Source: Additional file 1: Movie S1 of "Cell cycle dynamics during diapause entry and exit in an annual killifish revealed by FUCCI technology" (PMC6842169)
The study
The authors made transgenic Nothobranchius furzeri carrying fluorescent cell cycle reporters (FUCCI) and filmed living embryos to follow cell cycle state and cell movement through early development and around diapause.

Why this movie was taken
It covers epiboly (about Wourms' stages 18–19) in a double FUCCI embryo. Green (Azami-Green–Geminin) marks nuclei in S/G2/M; red (Kusabira-Orange–Cdt1) marks nuclei in G1/G0. The paper separates enveloping layer cells (large nuclei) from epiblast cells (small nuclei) by size. Confocal stacks cover only the upper half of the embryo; the methods give one stack every 10 min, at 26 °C. The movie has a section labelled "Raw aquisition" and one labelled "Particle tracking", where Imaris replaces detected nuclei with green or red dots, with lines as tracks. Scale bar 150 µm; a time colour bar is at lower right. Total duration is not stated.

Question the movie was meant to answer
How do the numbers, positions and movements of green and red nuclei behave during epiboly, and do the cell types differ?

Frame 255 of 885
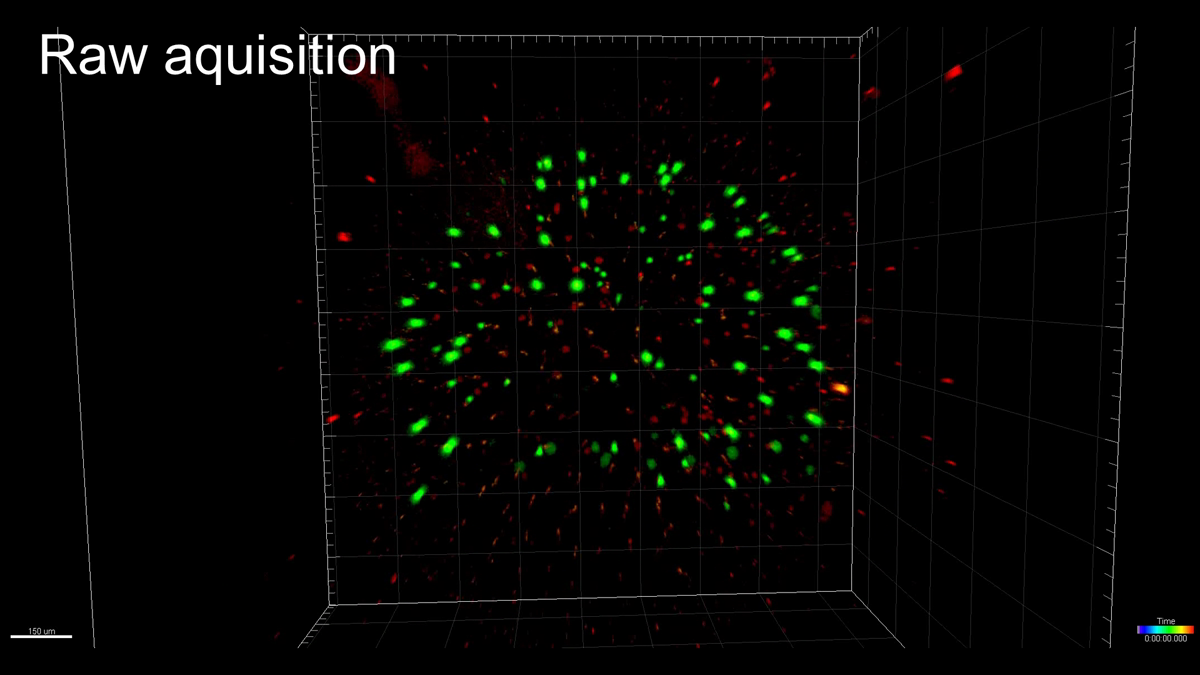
During epiboly the killifish embryo spreads its cells over a large yolk. Flat enveloping layer (EVL) cells form the outer epithelium, and epiblast cells lie beneath it. A yolk syncytial layer, known from other teleosts to help pull the sheet toward the vegetal pole, has no label of its own here. In annual killifish, deep cells are known to disperse during epiboly and form the axis only after reaggregating, so proliferation and migration can be watched before a body exists.

FUCCI reads out timed proteolysis: APC/C destroys Geminin from late mitosis through G1, while SCF-Skp2 removes Cdt1 once S phase begins. The experiment asks whether the two layers differ in cycle state and movement.

At clock zero, the embryo already holds a mixed population. Large, bright Geminin-positive nuclei, by size probably EVL, are widely spaced across the cap, as expected of broad, thin cells in S/G2/M. Between them lie smaller Geminin-positive nuclei and many small, fainter Cdt1 signals, consistent with epiblast cells split between cycling and G1/G0. Some Cdt1-channel specks, and the diffuse patches beyond the cap, may be autofluorescence rather than nuclei. One frame cannot show migration, division or how far epiboly has advanced.

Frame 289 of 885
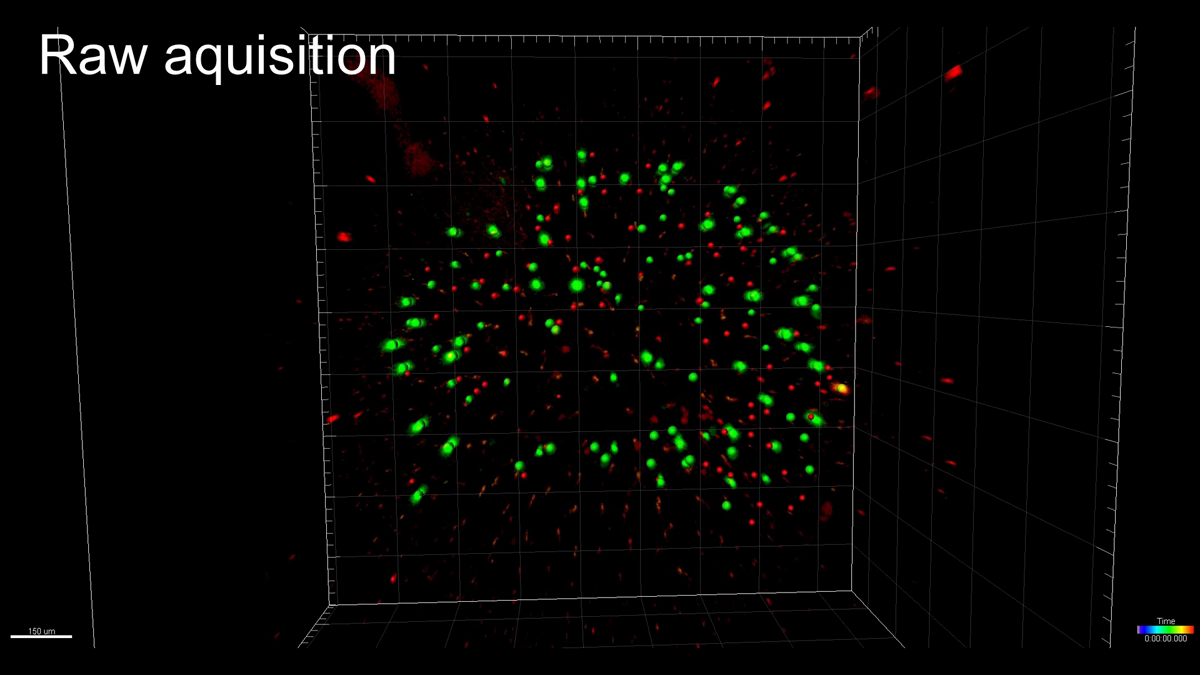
The embryo has not advanced: the clock still reads zero, and the nuclei hold their positions and brightness. The sudden gain in crisp, round signals comes from Imaris dots laid over detected nuclei, so it is not a burst of Geminin or Cdt1 accumulation, nor of division.

The dots do sharpen the starting census. Many mark small, rounded Cdt1-positive nuclei scattered among the Geminin-positive ones, supporting a cap where G1/G0 and S/G2/M cells intermingle. Most thin streaks in the Cdt1 channel, and the bright specks outside the cap, get no dot, which strengthens the suspicion that they are not nuclei.

Dim Geminin-positive nuclei toward one margin also receive full-strength dots. They could be in early S phase, with little Geminin accumulated, or simply deeper in the tissue. Geminin dots vary in size, whereas Cdt1 dots are nearly all small, as expected if EVL nuclei are mainly Geminin-positive and epiblast nuclei occur in both states. Because the dots hide the signal beneath them, nuclear size in the raw signal remains the better guide to EVL versus epiblast.

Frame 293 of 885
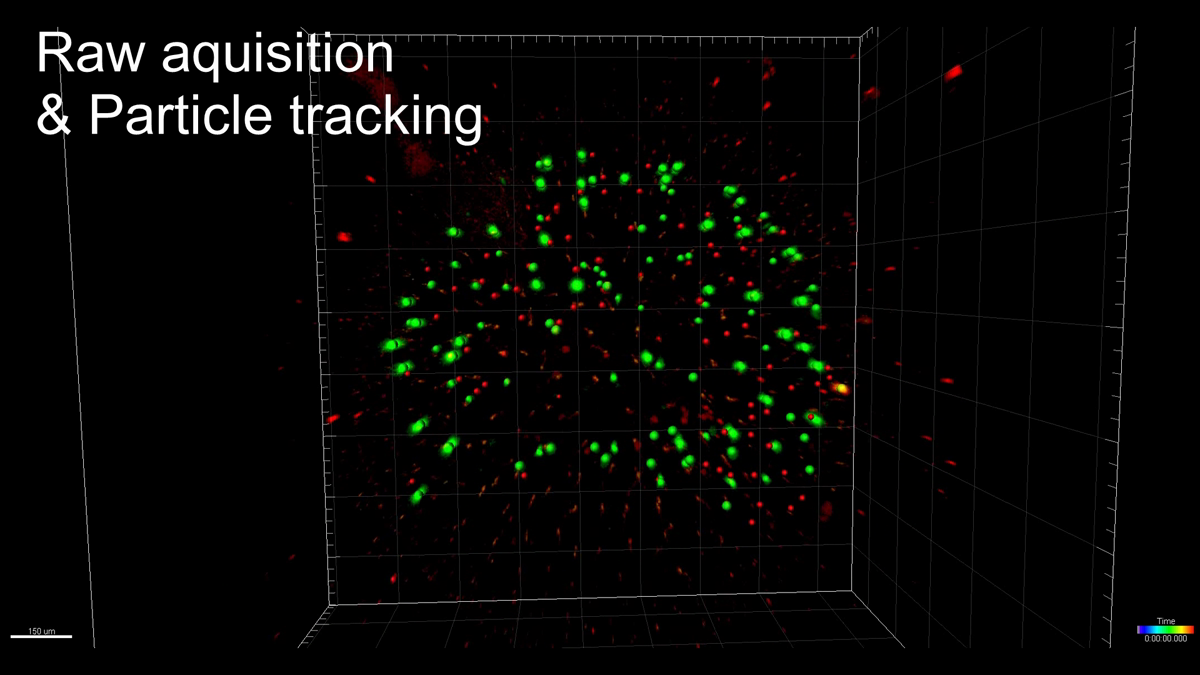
The embryo has not moved on: the clock still reads zero, and no nucleus shifts, divides or changes reporter. Only the caption changes, confirming that raw signal and tracking dots are now shown together, so this interval says nothing about migration or cycle speed.

The overlay does bear on the two layers. Along the flank of the cap, some Geminin-positive nuclei spill well beyond their dots, as expected of large EVL nuclei, while smaller neighbours are almost covered, as expected of epiblast. Part of that spill is probably axial blur, so the size difference supports the assignment without proving it.

One large Geminin-positive nucleus on this flank has a mixed-signal centre. It could be a cell at the G1/S transition, where Geminin rises before Cdt1 is fully degraded, but a Cdt1-positive nucleus lying above or below it would look the same.

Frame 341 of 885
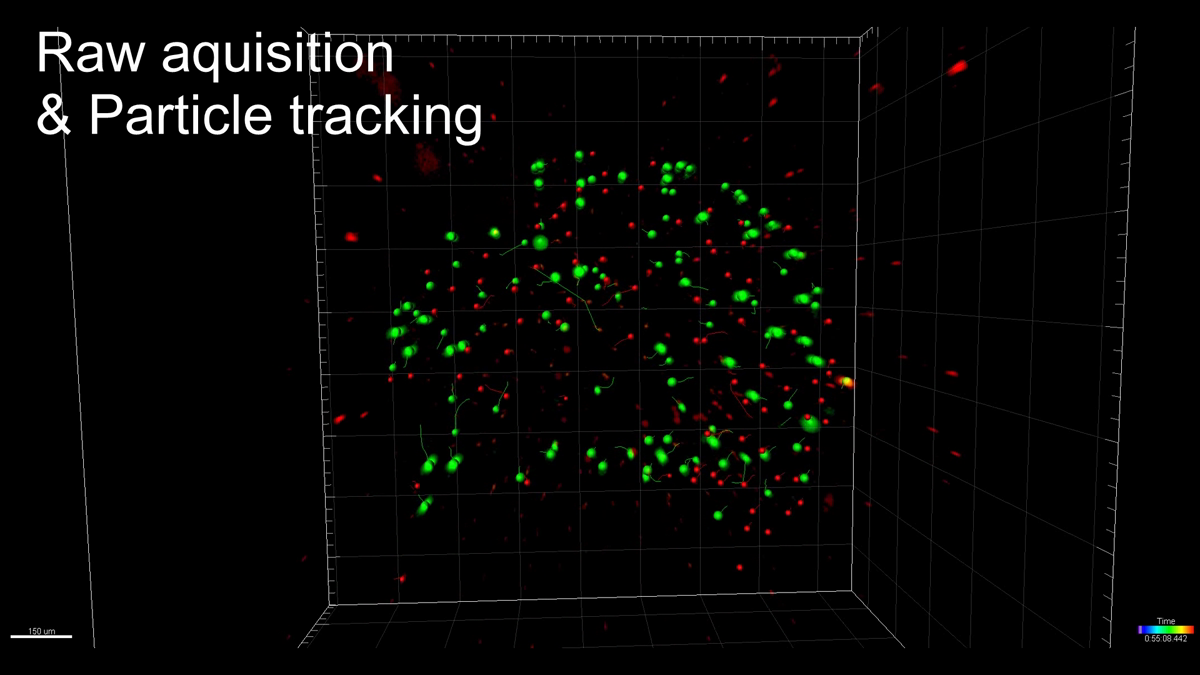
Migration now becomes measurable: over about 55 min, epiblast cells and some EVL cells move while the cap keeps its overall outline. Small nuclei of both cycle states leave short, often curved tracks in differing directions, consistent with deep cells wandering individually; neither S/G2/M nor G1/G0 appears to immobilise them. Large Geminin-positive nuclei near the cap's crest move little, whereas two on one lower flank shift roughly 90 µm toward the margin behind a slower leader, as expected if the EVL is drawn along as a connected sheet. The longest kinked track is probably a linking error.

Two large Geminin-positive nuclei, one near the crest and one on the flank opposite the stream, become round, diffuse and about 40 µm across within one imaging step, then stay so for about 45 min. Geminin released through a rounded cell at nuclear envelope breakdown would look like this, although mitosis would be slow, no daughters appear, and rounding before extrusion is possible. A small Cdt1-positive nucleus slides to the edge of the second one, so those signals came from separate cells. Most thin Cdt1-channel streaks vanish, further evidence that they were not G1/G0 nuclei.

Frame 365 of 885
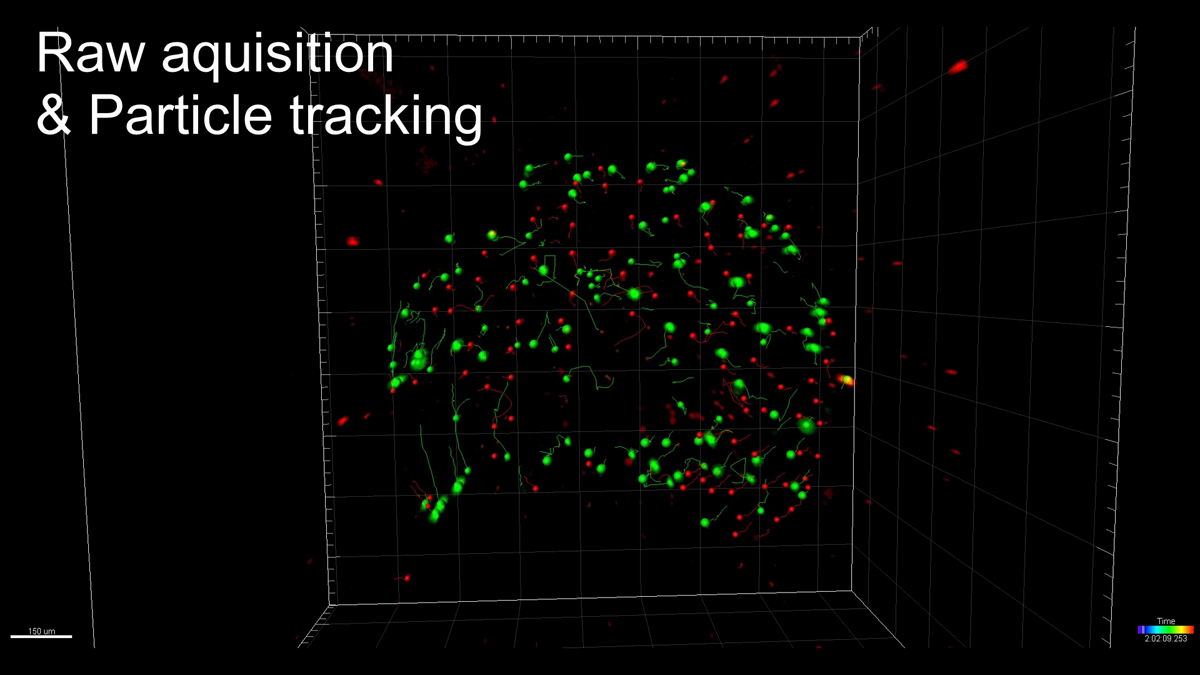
The EVL is now shifting as a regional sheet rather than evenly across the embryo. Over about 67 min, large Geminin-positive nuclei along one flank travel marginward on long, nearly parallel tracks, while those at the crest and opposite flank move much less. Connected epithelium drawn toward the vegetal pole would behave this way. Trailing nuclei close up behind the most marginal one, through convergence of the sheet or foreshortening where it curves around the yolk.

Epiblast cells are less coordinated. A small Geminin-positive nucleus leaves a hooked track and other small nuclei follow short, bent ones, although some Cdt1-positive neighbours near the moving flank also drift marginward, perhaps carried by the overlying sheet. Rectangular tracks are probably linking errors.

The broad Geminin signal near the crest collapses within about 20 min after lasting roughly 1.7 h, its counterpart on the opposite flank persists, and a third large nucleus, higher on the streaming flank, becomes broad and lobed. Abrupt swelling and abrupt loss fit a slow mitosis ended by APC/C-driven Geminin destruction; cell death or extrusion would also fit, since no daughters appear. In another annual killifish, EVL cells attempt division but fail cytokinesis during epiboly [PMC5465322].

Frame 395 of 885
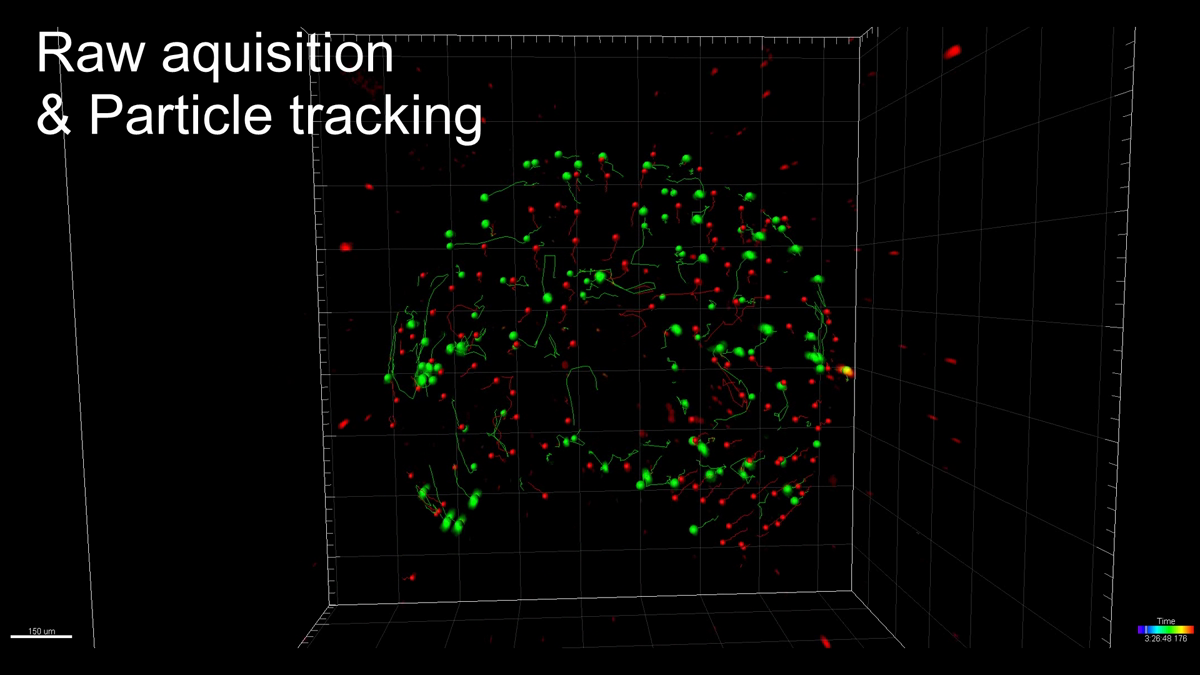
The balance of cycle states shifts over about 85 min: detected Geminin-positive nuclei fall from roughly 103 to 88, mostly among the large, EVL-like ones, while Cdt1-positive nuclei rise from about 88 to 111. Epiblast cells may be dividing into G1 daughters, but no resolved division links a lost Geminin signal to new Cdt1-positive nuclei, so better detection or movement into the imaged half could add to the rise.

Small Cdt1-positive nuclei on the lower flank opposite the earlier EVL stream now leave nearly parallel marginward tracks. Epiblast movement is therefore regionally coordinated in places, and G1/G0 cells clearly migrate, perhaps dragged by the overlying sheet.

The marginward EVL stream has slowed: its large Geminin-positive nuclei hold near the margin. Higher on that flank, the swollen nucleus breaks up into several dimmer Geminin-positive bodies among crowding neighbours, as a failed division leaving several nuclei might. The broad signal on the opposite flank fades after about 3 h, without identifiable daughters, and another large nucleus nearer the crest smears into an irregular patch. EVL nuclei thus seem to pass, one by one, through a slow mitosis-like change.

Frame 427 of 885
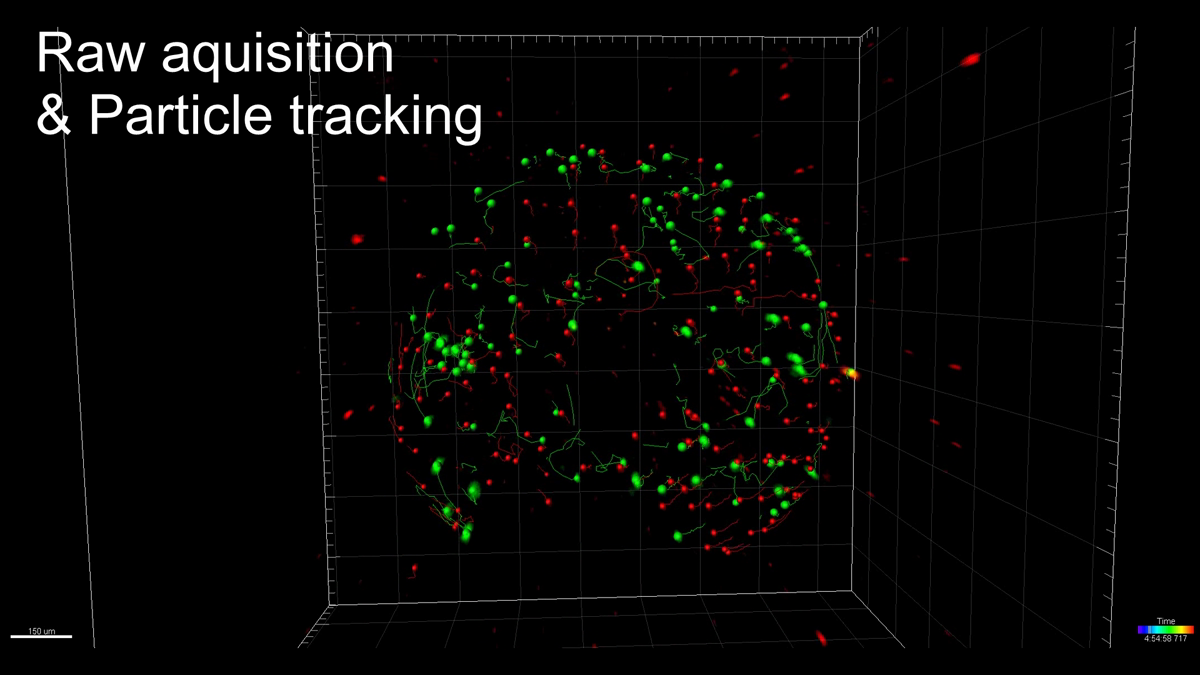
Over about 88 min, Geminin-positive cells gather on the flank of the earlier EVL stream, as separate tight groups become one larger cluster away from the margin. Convergence of neighbours is the simplest explanation. Division alone would not directly add Geminin-positive nuclei, since APC/C clears Geminin at mitotic exit, but breakup of a large nucleus without Geminin loss, S-phase entry or better resolution of crowded nuclei could contribute.

The net motion here is now inward, so the stream has partly reversed rather than just slowed. Specks outside the cap shift by only a degree or two and the Cdt1-positive nuclei show almost no net turning, so whole-embryo rotation does not explain the flow.

Two large Geminin-positive nuclei of the stream, near the lower margin, turn broad and dimmer within one imaging step, the same mitosis-like change seen elsewhere. The smeared nucleus between crest and opposite flank fades to a mixed-signal spot.

Near the crest, a large Geminin-positive nucleus, probably EVL, glides steadily for roughly 90 µm without losing Geminin. Cdt1-positive nuclei keep increasing, to nearly 130, and remain mobile, showing that G1/G0 epiblast cells are still changing position.

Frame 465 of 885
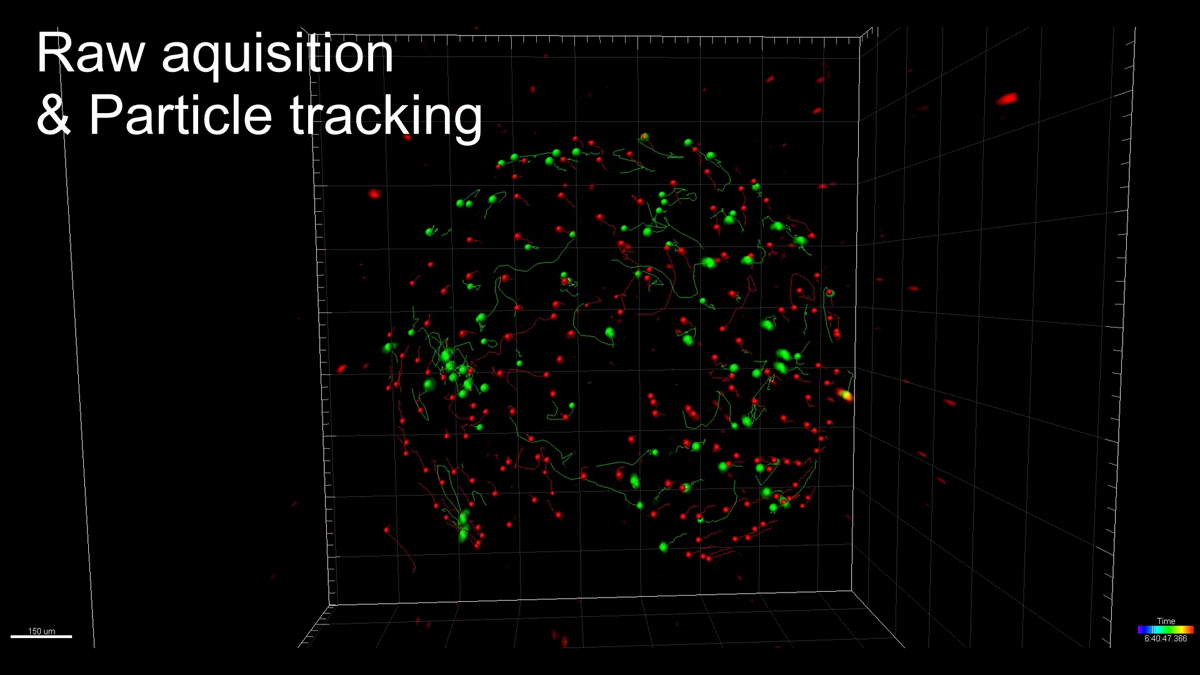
The two layers now behave more distinctly. Over about 106 min, large Geminin-positive nuclei on the lower flank resume moving marginward and draw together on long, converging tracks, as expected if the EVL is pulled down and narrows. Specks outside the cap turn in a sense that on this flank would carry nuclei away from that margin, so rigid rotation cannot explain this flow. The large nucleus near the crest keeps gliding along a curved path while retaining Geminin.

Two broad, dim stream nuclei near the lower margin lose their Geminin, and another large nucleus, between margin and cluster, becomes broad and round. Again no daughters are resolved.

The Geminin-rich cluster higher on that flank persists and shifts slightly, but tangled tracks suggest its nuclei rearrange within it. It could be a local group sharing S/G2/M, crowding, or several nuclei in one large EVL cell.

Elsewhere, Geminin-positive nuclei thin out, from about 91 to 70 overall, while Cdt1-positive nuclei rise from about 128 to 164 and wander. Epiblast division into G1 daughters fits, though cells entering the imaged half or missed detections could contribute, and no division is resolved.

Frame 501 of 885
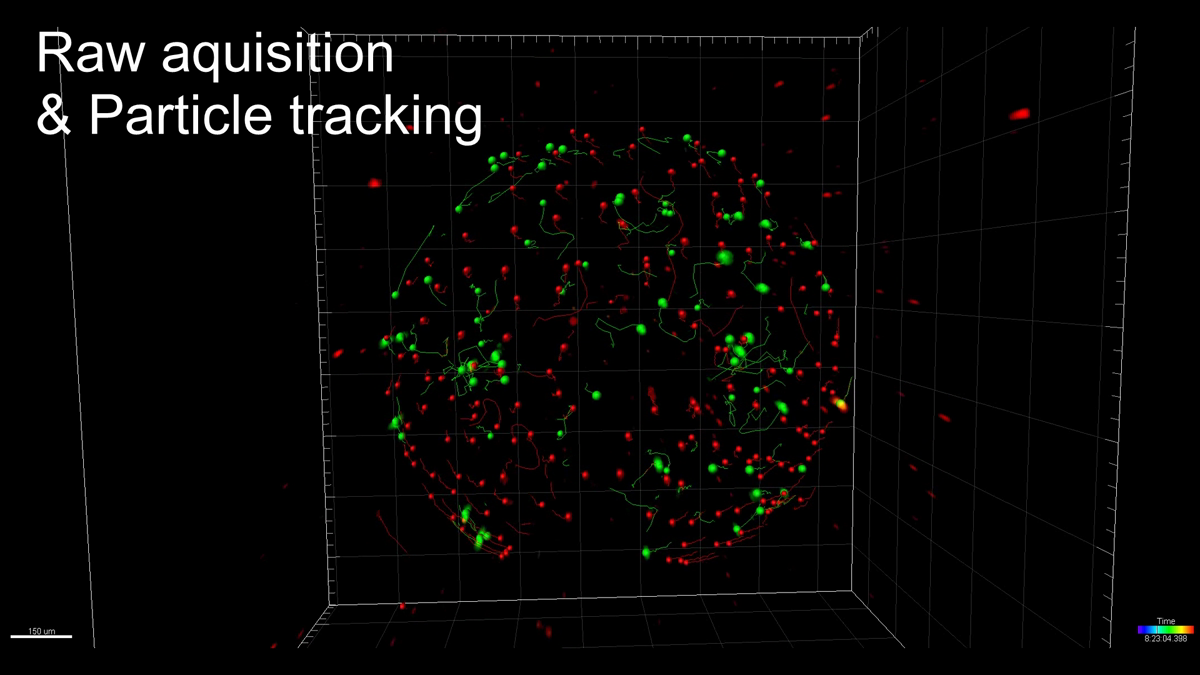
Geminin-positive cells now gather on both flanks. Over about 102 min, the earlier cluster loosens and shifts toward the crest, while nuclei on the opposite flank draw into a second group, also moving inward. Because the two groups approach each other, whole-embryo rotation cannot explain both; local convergence or crowding is likelier, and the tangled tracks show that nuclei still exchange neighbours.

Elsewhere, a few Geminin-positive nuclei run down the upper flank on long, smooth tracks against the rotation of outside specks, probably EVL moving over the yolk. The large nuclei at the lower margin advance only slightly. Cdt1-positive cells remain plentiful and mobile.

The large nucleus that had been gliding near the crest stops and, within one imaging step at about 7 h, becomes round and diffuse, then stays so for over an hour. Geminin released at nuclear envelope breakdown fits this sudden change, with a long delay before mitotic exit; no daughters are visible. A Cdt1-positive spot lies over it briefly and then slides off, which fits a passing epiblast cell better than G1/S. On the flank, another swollen nucleus disappears at about the same time.

